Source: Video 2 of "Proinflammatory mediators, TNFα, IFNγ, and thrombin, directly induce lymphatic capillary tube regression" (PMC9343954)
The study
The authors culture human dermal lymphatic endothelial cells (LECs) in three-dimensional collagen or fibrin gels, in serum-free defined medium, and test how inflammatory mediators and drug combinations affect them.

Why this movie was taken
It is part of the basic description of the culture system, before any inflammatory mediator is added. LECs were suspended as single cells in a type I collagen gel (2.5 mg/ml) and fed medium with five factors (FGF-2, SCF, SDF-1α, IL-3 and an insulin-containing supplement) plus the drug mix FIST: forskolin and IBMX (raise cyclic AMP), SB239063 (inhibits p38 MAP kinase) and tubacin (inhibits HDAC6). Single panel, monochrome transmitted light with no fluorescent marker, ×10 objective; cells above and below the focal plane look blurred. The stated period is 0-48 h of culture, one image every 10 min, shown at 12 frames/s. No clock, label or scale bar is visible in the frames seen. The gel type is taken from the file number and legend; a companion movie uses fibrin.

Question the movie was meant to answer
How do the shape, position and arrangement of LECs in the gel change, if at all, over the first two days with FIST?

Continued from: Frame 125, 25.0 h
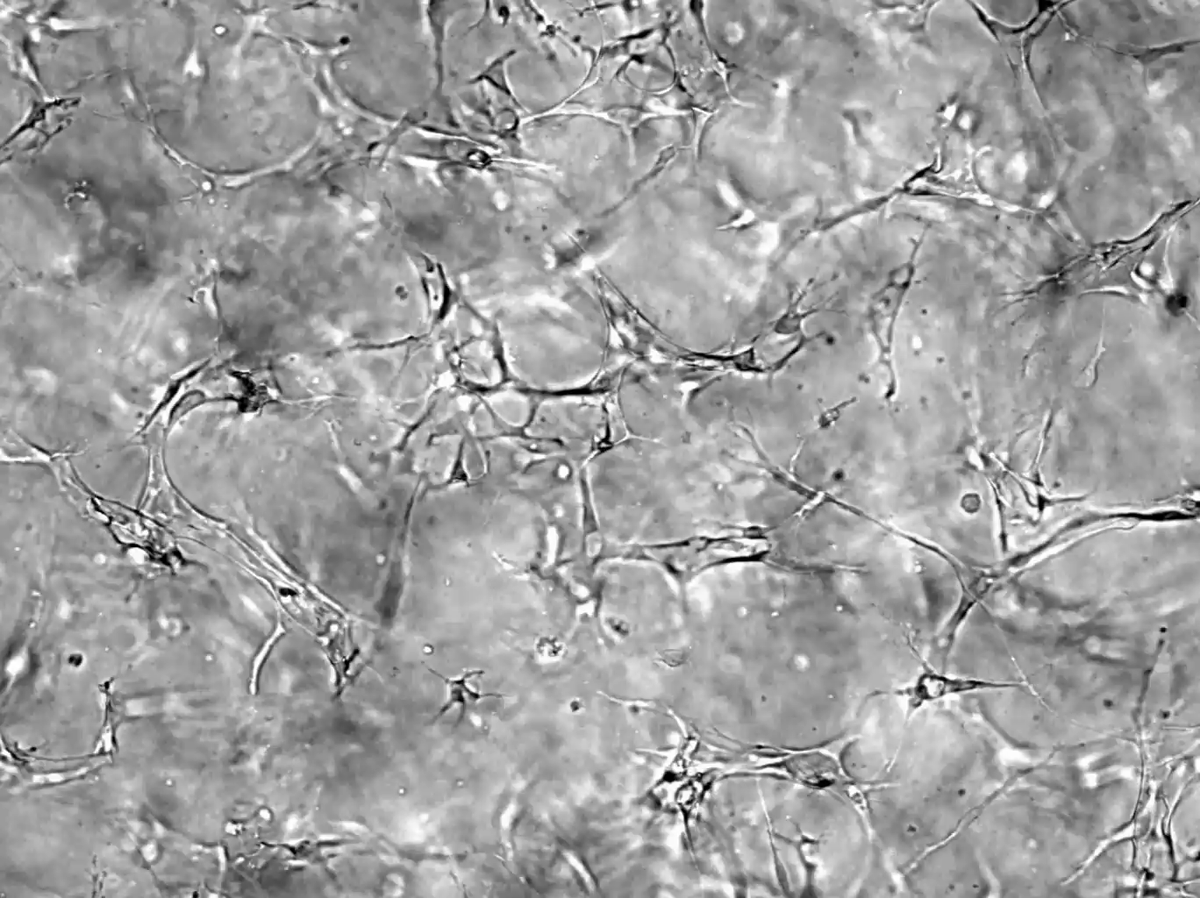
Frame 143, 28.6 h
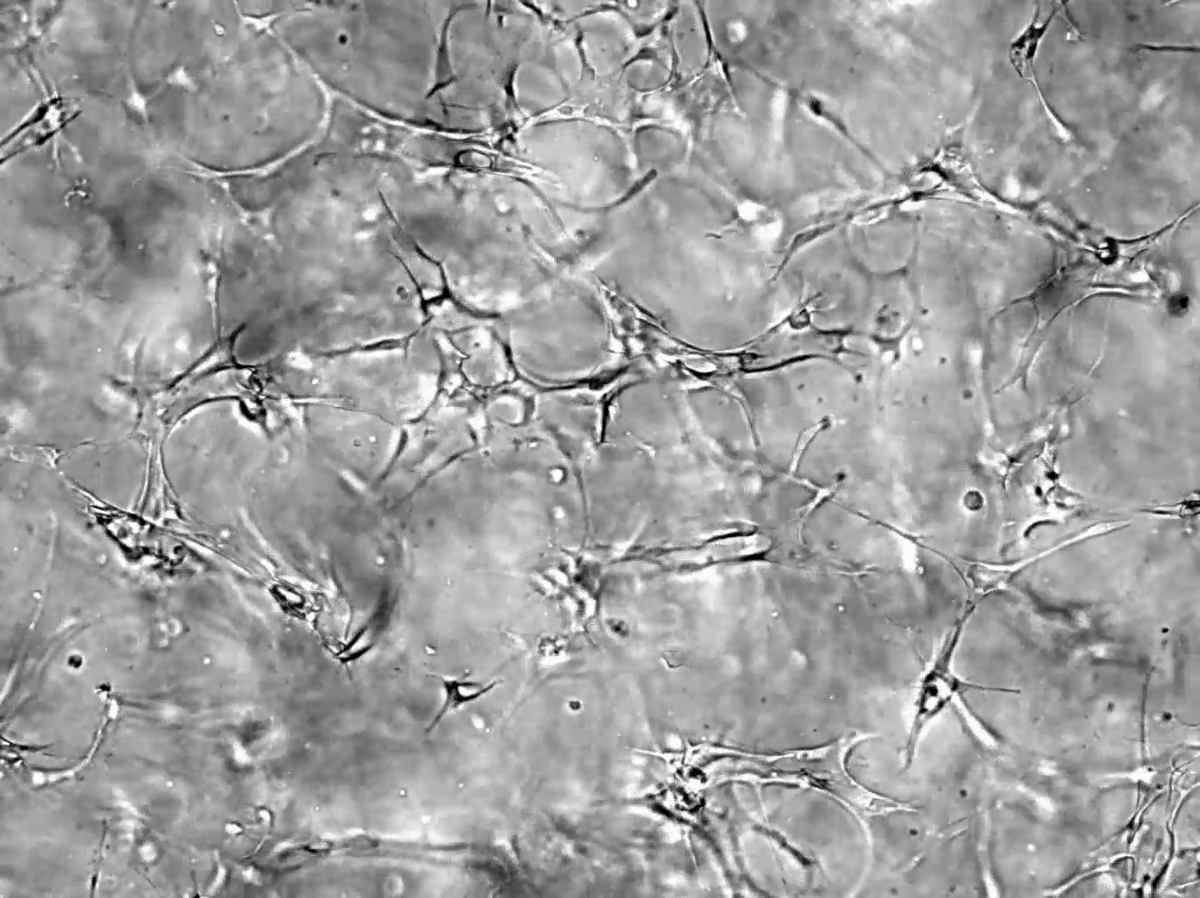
The LECs keep swapping connections, so the network holds its overall plan while individual links change partners. The vertical link below the central cord, which seemed secure at 25.0 h, does not last. Its upper part shortens into a thick, dense segment by 26.8-27.4 h while its lower part thins, and they have separated by 28.6 h. Contraction on a weak junction or collagen anchor would explain this. The lower strand is not lost: its top now leans to the neighbouring central cells instead. Nearby, the branched strand extends processes up to the central cord and meets it by about 26.6-26.8 h, although that contact is already thinning, and the upper-right cells draw into a more continuous cord. The thick right-hand band, in contrast, has thinned and now ends in a taper.

Neighbour-free extensions also retract: the lower-left bundle loses its side branch by about 26.2 h, and the re-spread star-shaped cell keeps fewer spikes.

The new upper-cord compartment about doubles in length and becomes a smooth oval by 28.6 h, consistent with an inflating vacuole or early lumen segment, while the remnant of the older cavity beside it collapses by 28.0 h. A clear, lens-shaped space also lies within the central cord at 28.6 h, but it could be merely a gap between strands; no continuous tube is evident.

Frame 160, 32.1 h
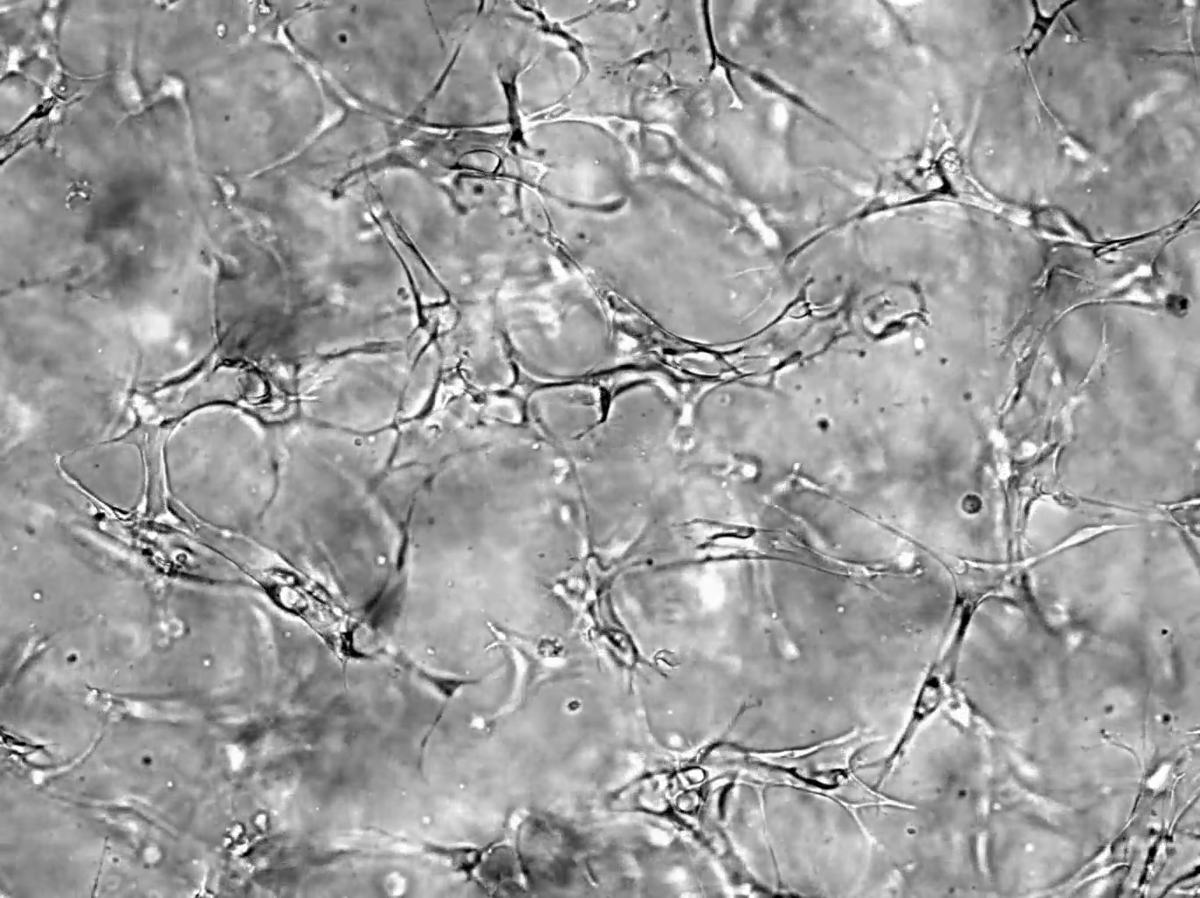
The LECs are linking the remaining islands into a wider network, still at the cost of failed side connections. On the right, cells below the upper-right cord elongate and align from about 30.3 h, and by 31.5-32.1 h they form a loose vertical cord toward the lower-right junction. The vacuole-bearing cell below that junction becomes a long spindle reaching the bottom cluster, and the re-spread star-shaped cell meets the lower-left bundle by about 31.5 h. Following tensed collagen tracks would explain such directed reaching, though depth overlap remains possible.

The link between the central cord and the branched strand does not hold: its fine process is drawn back onto the cord by about 29.2 h, and a thicker, slightly out-of-focus one shortens to a blunt stub, as expected if their adhesion was weak.

The cord's free end opens a clear compartment at 29.2-30.3 h, then curls into a ruffled, rounded mass by 31.5 h. Two small compartments instead open side by side in the bottom cluster, dark-rimmed at 30.3 h and clear by 31.5 h, and the upper-cord oval goes on lengthening. Lens-shaped spaces persist within the central cord, so cavities may last better where neighbours flank them, but continuity remains unproven.

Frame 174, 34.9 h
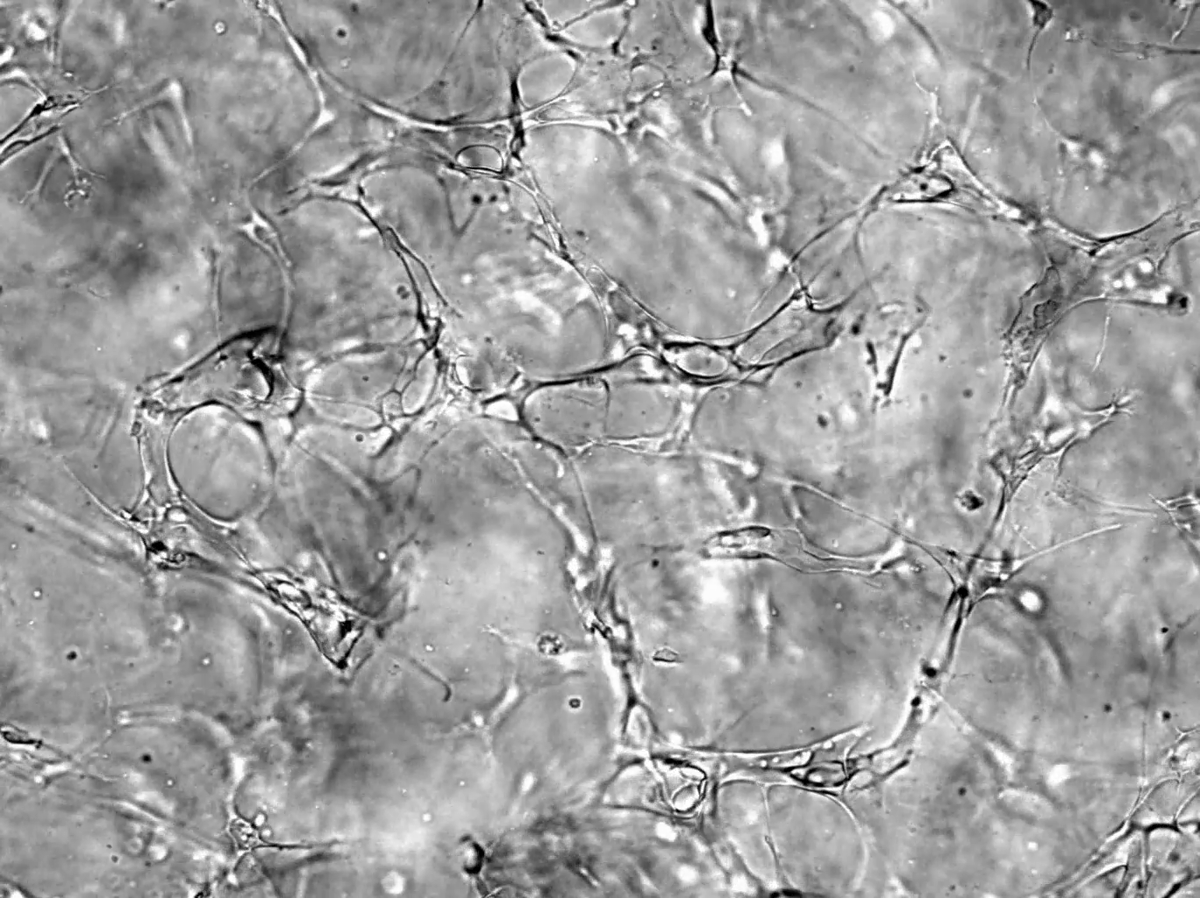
The LECs are turning loose contacts into continuous cords, so the network now encloses larger meshes. The branched strand below the central cord straightens and reaches the bottom cluster by about 33.5-33.9 h, while the lower-right spindle bends into the same cluster by 34.5 h; together they form a U-shaped cord. Shared tension, with junctions holding the ends, would explain this. The central and upper-right cords also connect by about 34.5 h, and a second strand stands above the dense left arch, ending in a small foot directed at the upper cord, so the failed bridge is being rebuilt although its top contact is not yet clear.

Retraction is not final: the blunt stub below the central cord spreads a foot by 33.1 h and joins neighbouring strands, closing a small mesh. Other links still fail. The ruffled end of the cord collapses and separates as a thin V-shaped remnant, and the lower-left bundle loses its contact with the star-shaped cell.

One lens-shaped space in the central cord becomes a clearer oval, and the paired compartments in the bottom cluster enlarge amid smaller ones until two thin-walled spaces dominate by 34.5-34.9 h. These are consistent with growing vacuoles or early lumen segments, but no continuous tube is visible.

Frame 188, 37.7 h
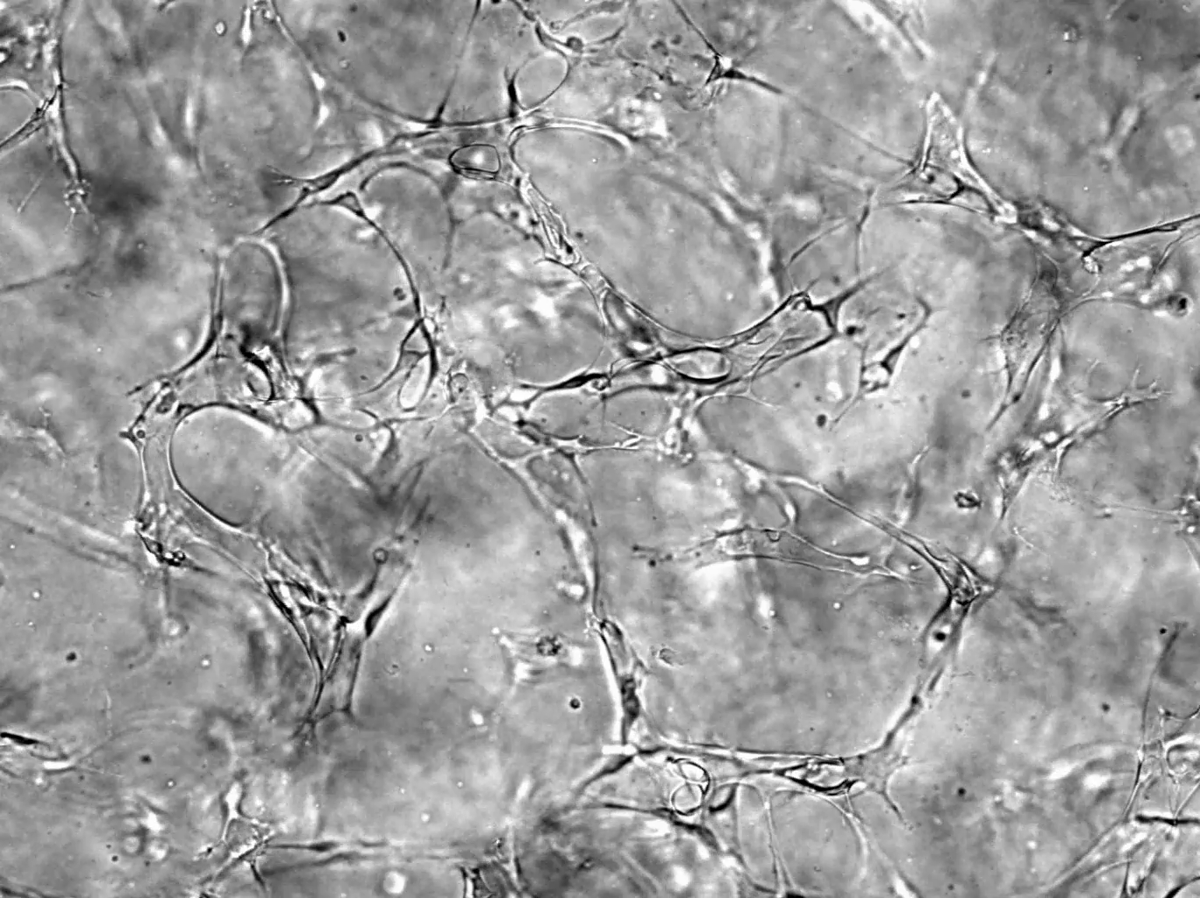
The LECs are extending new branches from existing cords while relocating the tension-bearing links. The lower-left bundle splits its blunt tip from about 35.9 h into two downward legs, and another strand joins it from above by 37.3 h, making a branched junction. The dense left arch opens into a tall loop whose bridge reaches the upper cord by about 36.3-36.9 h, while the round mesh below loses its right wall. Forces probably shift as cells change partners, strengthening some links and unloading others.

The link from the central cord to the lower-right junction thickens, but the right-hand vertical cord thins just above that junction, and the central cord's right end becomes spiky as its upper-right link weakens. The V-shaped remnant spreads fresh processes by 37.3 h, so it is a living cell rather than debris.

The elongated cell between the two sides of the U loses the clear outline of its end compartment between about 35.5 and 37.7 h. The paired spaces in the bottom cluster, the upper-cord oval and the central-cord lens persist. Cavities inside cords may therefore last better, but connection alone cannot be enough, because the large upper cavity also sat in a linked cluster when it collapsed.

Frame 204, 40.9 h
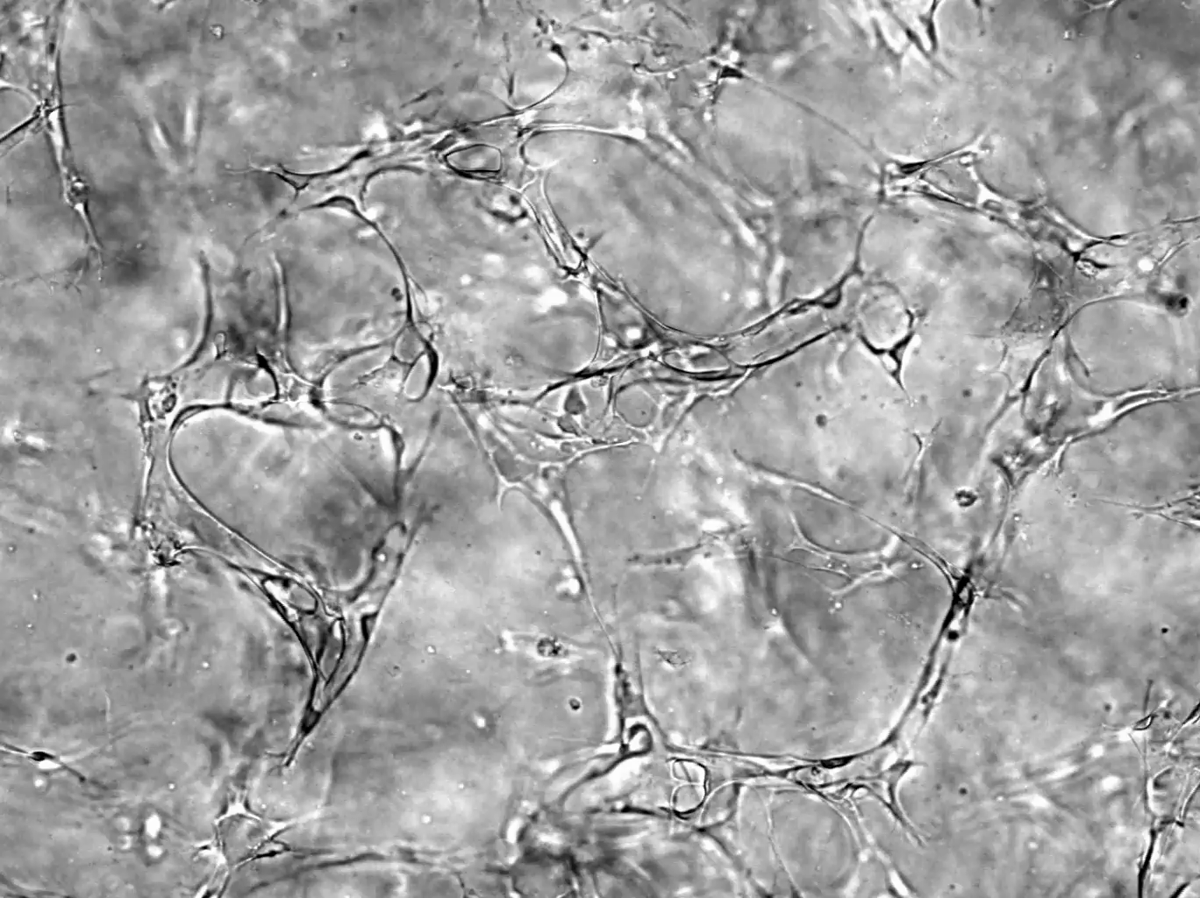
The LECs are still trading links under tension, closing one mesh while another opens. The left limb of the U, a robust cord at 37.7 h, narrows midway from about 39.3 h and is a fine thread by 40.9 h. Its upper cell draws toward the central cord and spreads into a web-like foot, while its lower part shortens onto the bottom cluster. Pulling from both ends on a weak junction probably stretched it.

The lower-left bundle instead consolidates: its two legs converge into one tapered tip by about 38.7-39.3 h, and its upper arm meets a process descending from the arch, restoring the mesh's right wall. The tall loop above opens at its top by 40.9 h.

The V-shaped cell is reincorporated, joining the central cord's right end around a rounded space by 40.3-40.9 h. The link from that cord to the lower-right junction thins, so its earlier thickening did not last. Clear spaces in the upper and central cords persist, the central one narrower, still without a visible continuous lumen.

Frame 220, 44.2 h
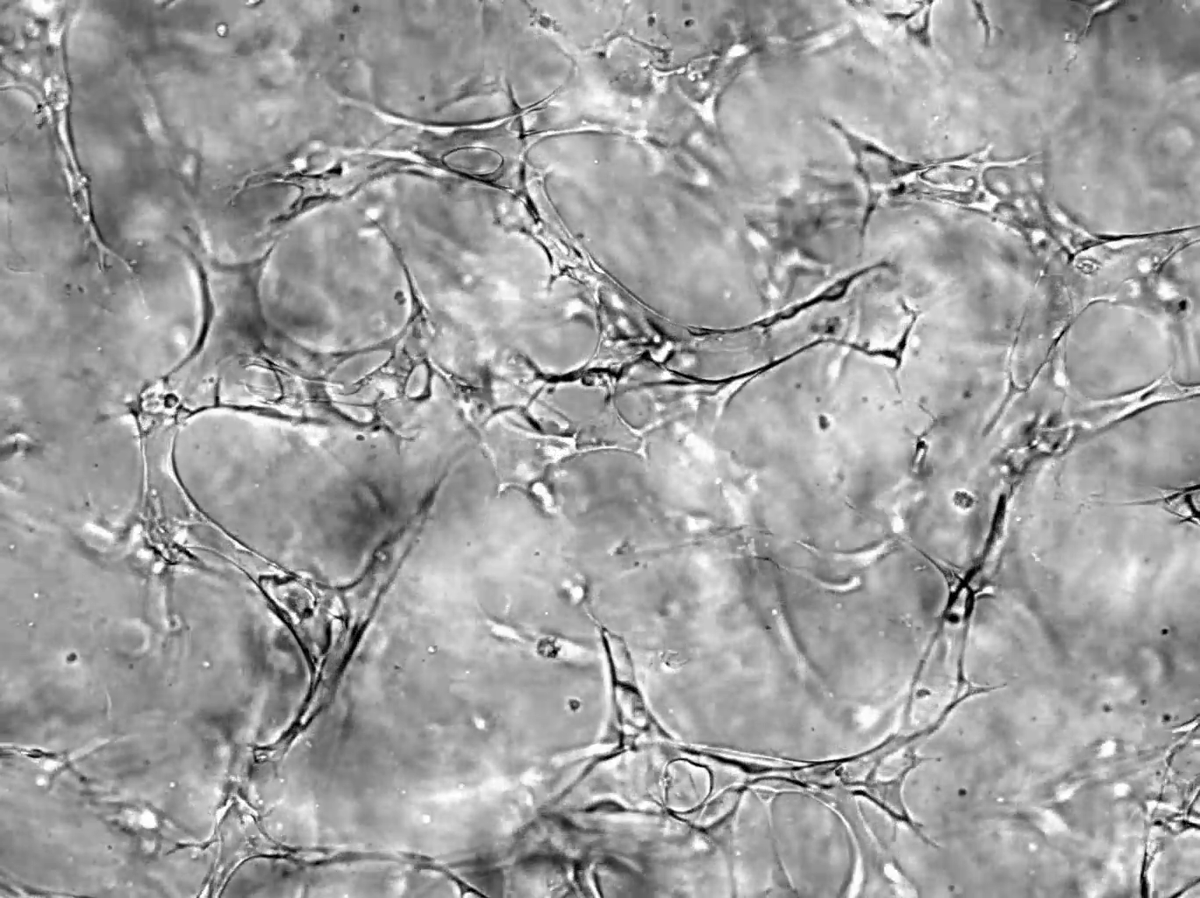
The LECs are completing some link failures while making new joins, so the network still turns over as a whole. The thread in the left limb of the U becomes faint and beaded at about 42.6-43.0 h and has parted by 43.4 h. Its upper foot recoils into a rounded, blebby mass, while the lower end stands as a stiff spike on the bottom cluster with a short beaded tail. Recoil from both ends fits a tensed link breaking, with blebbing suggesting cortical contraction or cell stress.

The lower-left bundle extends downward and meets the group below it by about 42.2-42.6 h, but the arch's descending process withdraws, reopening the mesh's right wall. Above the arch, cells now border a smooth, rounded mesh.

The bottom cluster's two compartments become one: the thin septum between them is last visible at about 42.6 h and gone by 43.0 h, leaving one larger, smooth-walled space. This looks like coalescence, as in blood endothelial cells, where intracellular vacuoles fuse to build the lumen [PMC5598984], although one or two cells could own this space. In contrast, the central cord separates from the upper-right cells by 44.2 h and its strands splay into a fork; the lens between them loses its far wall by 43.4 h and opens into the fork, so it was probably an inter-strand gap. The upper-cord oval persists and has lengthened.

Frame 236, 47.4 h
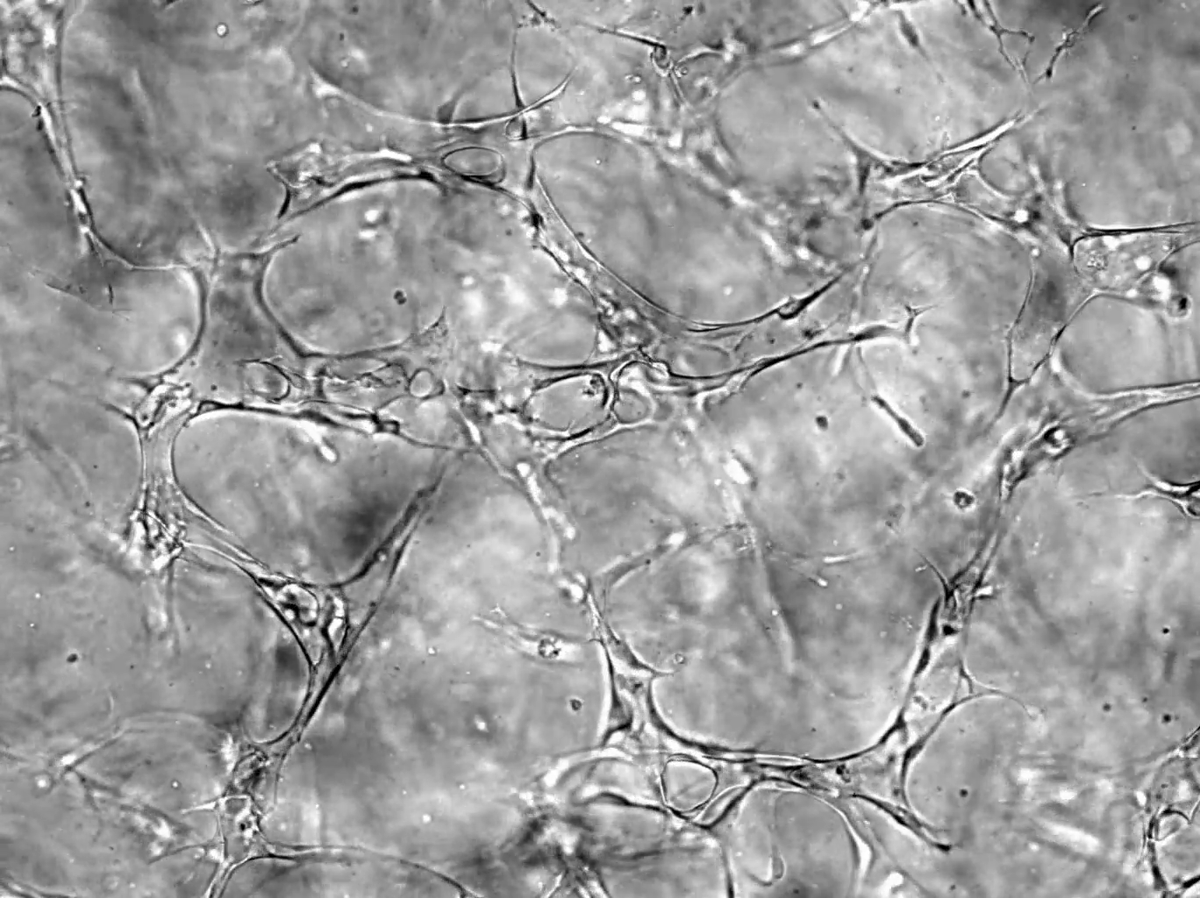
The LECs are repairing several failed links as the movie nears its end. In the left limb of the U, the blebby mass stretches downward again from about 45.0 h into a slightly out-of-focus, beaded strand, while the former spike spreads into a web-like foot. By 47.4 h the two nearly meet, with a short gap left between them, and the foot has meanwhile joined another strand lying between the sides of the U. The blebbing after the break was thus probably contraction rather than lasting damage. The central cord's upper strand also reconnects with the upper-right cells. The right limb of the U draws into one broad band, and the far-left cord reaches the arch between about 45.8 and 46.8 h.

Turnover continues: the round mesh loses its remaining right wall, leaving a fan-like foot, while a small isolated cell stretches from spiky to rod-shaped by 46.4 h.

The oval in the upper cord and the bottom cluster's merged compartment persist. Over two days, scattered cells have become an interconnected, continually remodelled cord network with candidate lumen segments, but no demonstrated continuous lumen. Without an untreated comparison, FIST's contribution cannot be isolated.

